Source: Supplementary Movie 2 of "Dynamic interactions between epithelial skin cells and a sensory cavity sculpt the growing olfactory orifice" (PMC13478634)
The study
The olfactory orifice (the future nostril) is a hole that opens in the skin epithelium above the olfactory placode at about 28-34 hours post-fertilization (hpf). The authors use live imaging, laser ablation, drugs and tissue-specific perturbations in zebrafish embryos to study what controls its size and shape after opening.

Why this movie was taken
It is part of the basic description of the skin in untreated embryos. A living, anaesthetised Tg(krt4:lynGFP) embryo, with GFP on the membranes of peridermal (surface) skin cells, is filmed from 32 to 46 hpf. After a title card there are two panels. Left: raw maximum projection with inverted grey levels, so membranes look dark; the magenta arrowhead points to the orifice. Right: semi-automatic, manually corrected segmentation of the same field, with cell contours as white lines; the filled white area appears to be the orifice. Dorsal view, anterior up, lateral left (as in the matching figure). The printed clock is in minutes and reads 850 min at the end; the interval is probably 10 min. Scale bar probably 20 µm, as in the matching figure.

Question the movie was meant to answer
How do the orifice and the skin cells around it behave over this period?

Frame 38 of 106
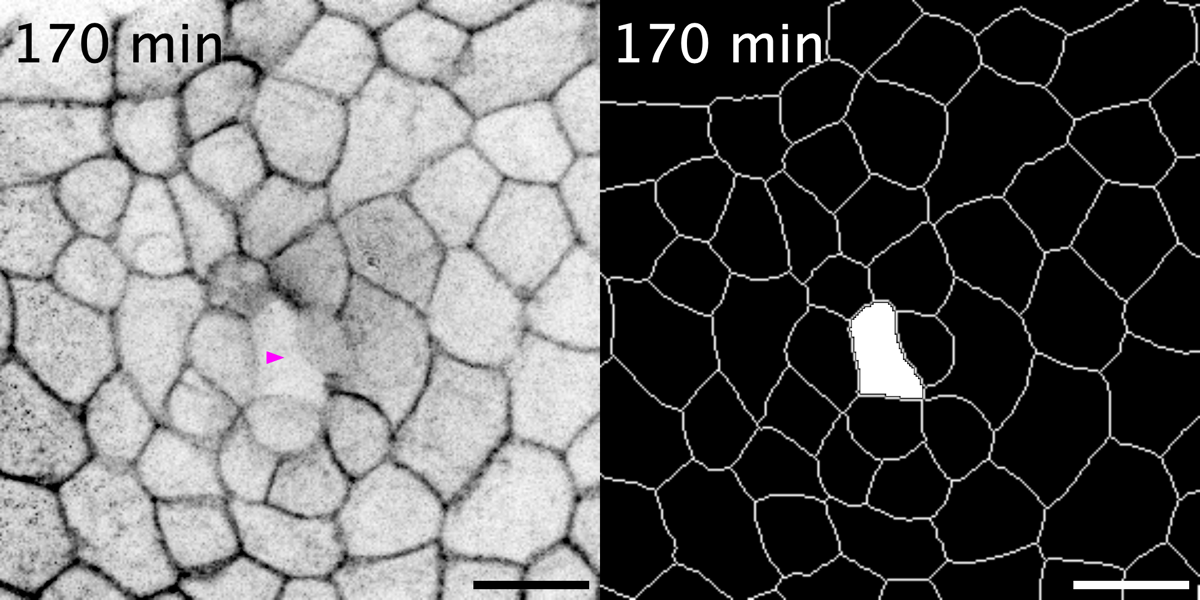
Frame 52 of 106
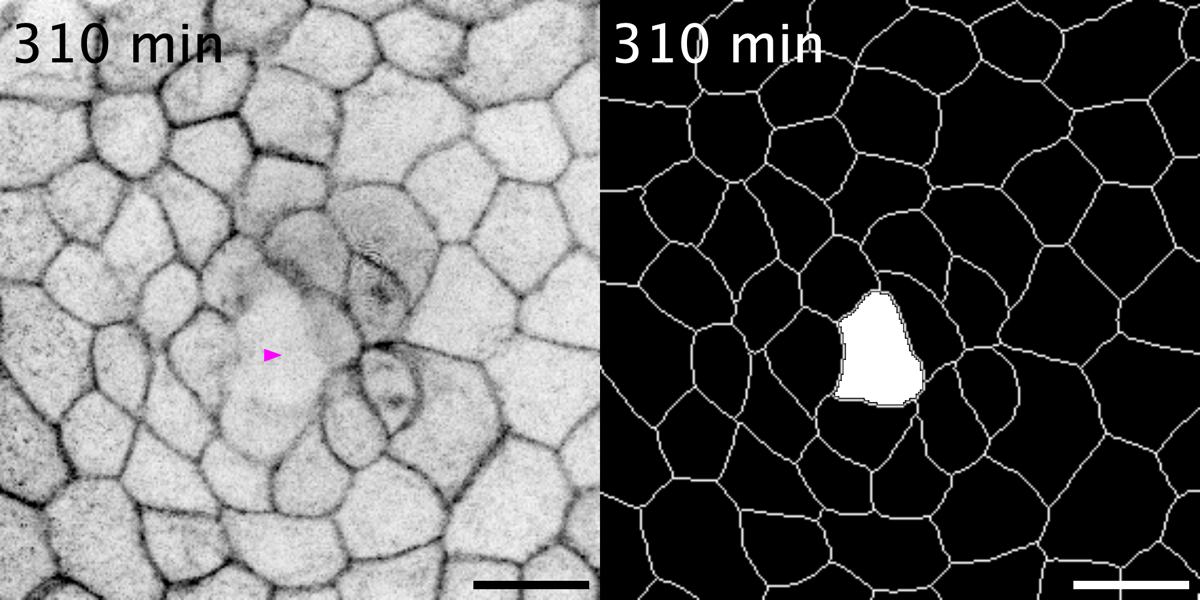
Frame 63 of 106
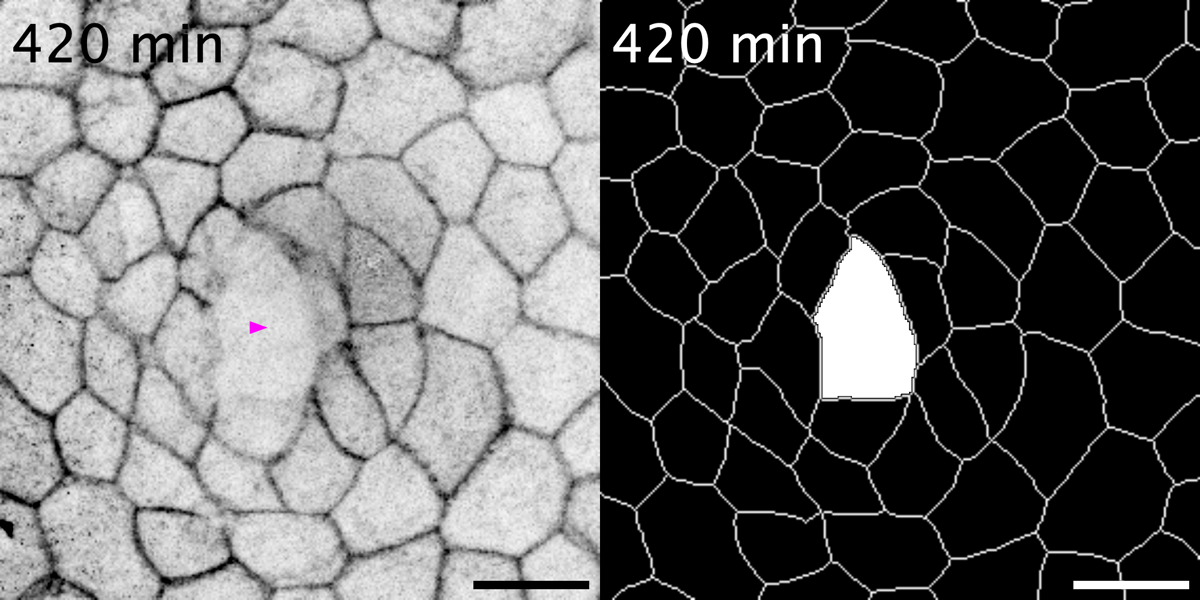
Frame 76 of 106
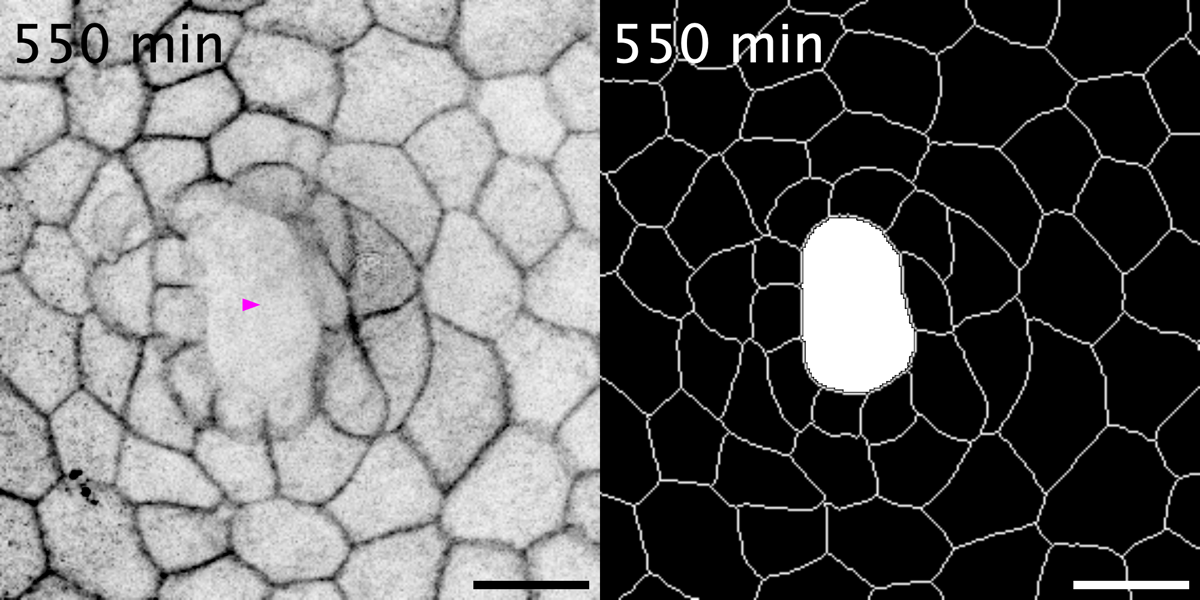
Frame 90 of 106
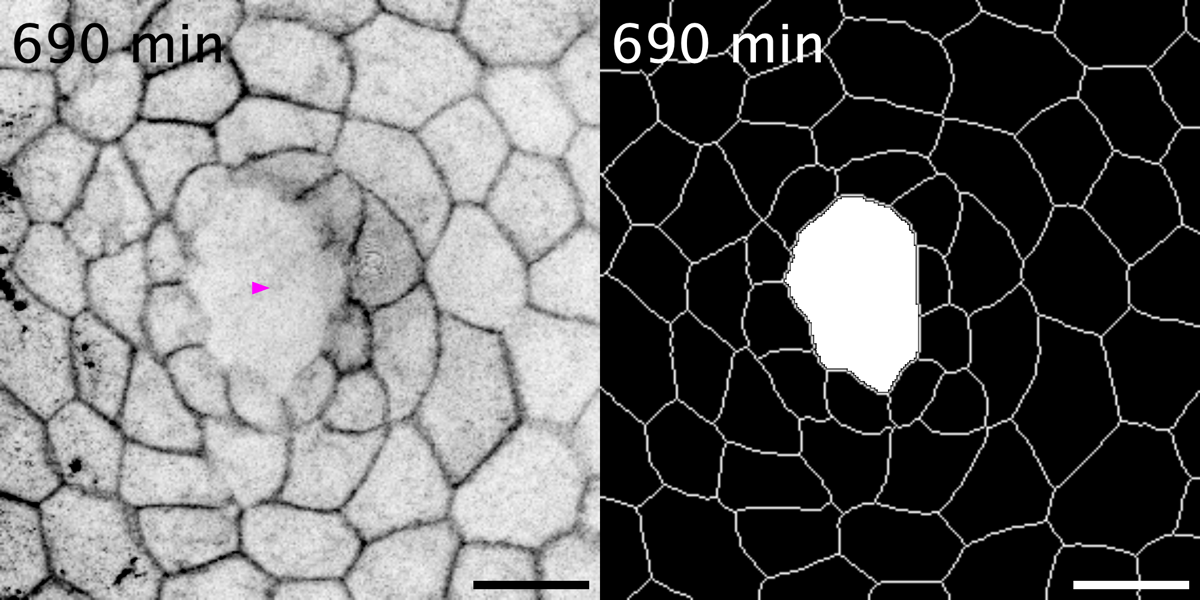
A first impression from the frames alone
The orifice grows by alternating lengthening and widening, and returns to an aspect ratio near 1.5. Seen in the traced outlines: lengthening (170–220 min), widening (240–270), mainly lengthening (310–420), anterior broadening (490–550), lengthening (550–600), widening (640–680) and lengthening again after about 770 min. Length to width is about 1.6 at 0 min, 1.3 at 310, 1.6 at 420, 1.5 at 550 and 1.5 at 850 min, although area rises about sixfold. The axes alone give less than fivefold, so the rest comes from an angular wedge filling out to an oval. Inference: size and shape may be controlled separately, with anteroposterior and mediolateral forces taking turns or correcting each other. Faint edges and manual tracing could create some of the steps.

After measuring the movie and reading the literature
Growing nostril wobbles in shape while enlarging
In one zebrafish embryo the future nostril enlarges about six-fold, rounds up once from twice as long as wide to about 1.5 times, and later shows one lengthening followed by one widening that are also visible in the raw images; whether this is a regular or controlled alternation cannot be told from one movie.

The tests that would settle this claim, blind retracing, other growing embryos and cuts along one axis, cannot be run on the deposited data. Everything below is one embryo.

The future nostril first shrinks, then enlarges to 6.3 times its starting area while an angular outline fills into a smooth oval. It did not start at a ratio of 1.5 and return there. For four hours it was about twice as long as wide, then rounded to about 1.5 around 250-270 min and stayed there without trend. Raw edges show about half to two thirds of that rounding; the remainder is probably tracing. From 270 min both axes scale alike with area, though the confidence interval is wide.

Of the seven phases named by the first reader, four match in direction, one (490-550 min, called broadening) measures as lengthening, and two are absent in all three shape measures. Across the whole movie the opposition of length and width growth rates is weak and depends on measure and smoothing: -0.27, -0.12 and -0.02, with only the first passing a drift null. A planted 200-min rhythm of 5% per axis would almost always have been detected; one of 3% often would not. Regular strong alternation is therefore unlikely.

I first blamed tracing. A better raw-image check went against that. Guided only by a slowly varying outline, it recovered the traced shape excursions (r=0.61-0.78), including the lengthening near 490-550 min and the widening near 640-680 min. After 440 min length and width rates oppose each other in tracing (-0.62 to -0.76) and raw edges (-0.56 to -0.66). But I chose that window after seeing the data, it holds about one cycle, and corrected p values are 0.029, 0.036 and 0.21. The detector also shares the traced centroid.

What is seen is a growing oval with real, irregular shape excursions. What is inferred is their cause. Reshaping of a posterior border cell coincides with the lengthening near 540 min, so local cell events, or the cavity below, are my preferred explanation. Separate or self-correcting front-back and side-side forces remain untested.

The paper plots area, perimeter and solidity but no length-width kinetics. It links orifice size to the cavity (R=0.80), and in review the authors leave open how the cavity's oval is maintained. The excursions are not in print as far as searched, but their biological weight is small until they repeat in the authors' nine movies.

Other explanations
1. Slow tracing drift and edge switching, about 20%. For: the traced anterior tip jumps at 380 min without an equally sudden raw change; raw aspect-ratio steps at 240-270 min are only about 50-70% of traced. Against: raw and traced aspect ratio correlate 0.61-0.78. This was my first explanation and the raw check weakened it.
2. Coordinated alternation or mutual correction of AP and ML growth, about 12%. For: late rate correlation -0.62 to -0.76 traced, -0.56 to -0.66 raw. Against: whole-movie correlations -0.27/-0.12/-0.02, no excess switches, smoothing-dependent, post hoc window, one cycle, one embryo.
3. Tilt or projection changes, about 8%. For: maximum projections, curved cavity that flattens. A deformation or tilt changing one axis fits excursions; opposite changes in both axes fit tilt less well. Untested: no z-stack.

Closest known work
PMC13478634 (source; opened by passages, figures and supplements): same orifice; reports growth and scaling with an oval cavity. Left as new: length/width kinetics in one embryo, namely one early rounding and one late lengthening-widening excursion.
Its reference 17 (Dev. Cell 2023; not found in searches 17, 25, 36, not opened): oval shape at opening with anterior and posterior cables, known here only through the source and review file.
PMC6773445 (opened in passages): zebrafish otic vesicle; pressure drives growth and patterned material properties shape it anisotropically; a different, closed organ, no alternation in the passages read.
PMC10903447 (opened in passages): review of how mechanical anisotropy gives non-spherical lumina; theory.
PMC9148979 (search opening only): Drosophila dorsal closure, a closing opening pulled by neighbouring tissue.

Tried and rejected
Global half-threshold segmentation of the raw panel leaked into the posterior border cell (IoU 0.44-0.85). The two-axis half-edge detector was misled by inner brightness boundaries and was replaced by the guided radial detector, which is centred on each frame's traced centroid and so is not fully independent. First Movie 8 threshold failed. Drift-registered edges suggested mostly anterior advance (119 versus 19 px) but registration on moving skin is unvalidated and embryos 1, 6 and 7 in Supplementary Fig. 1a shift posteriorly, so it is not claimed. Tests still needed and not possible here: blind repeat tracing, the other 8 growth movies, axis-specific laser cuts, simultaneous cavity imaging.

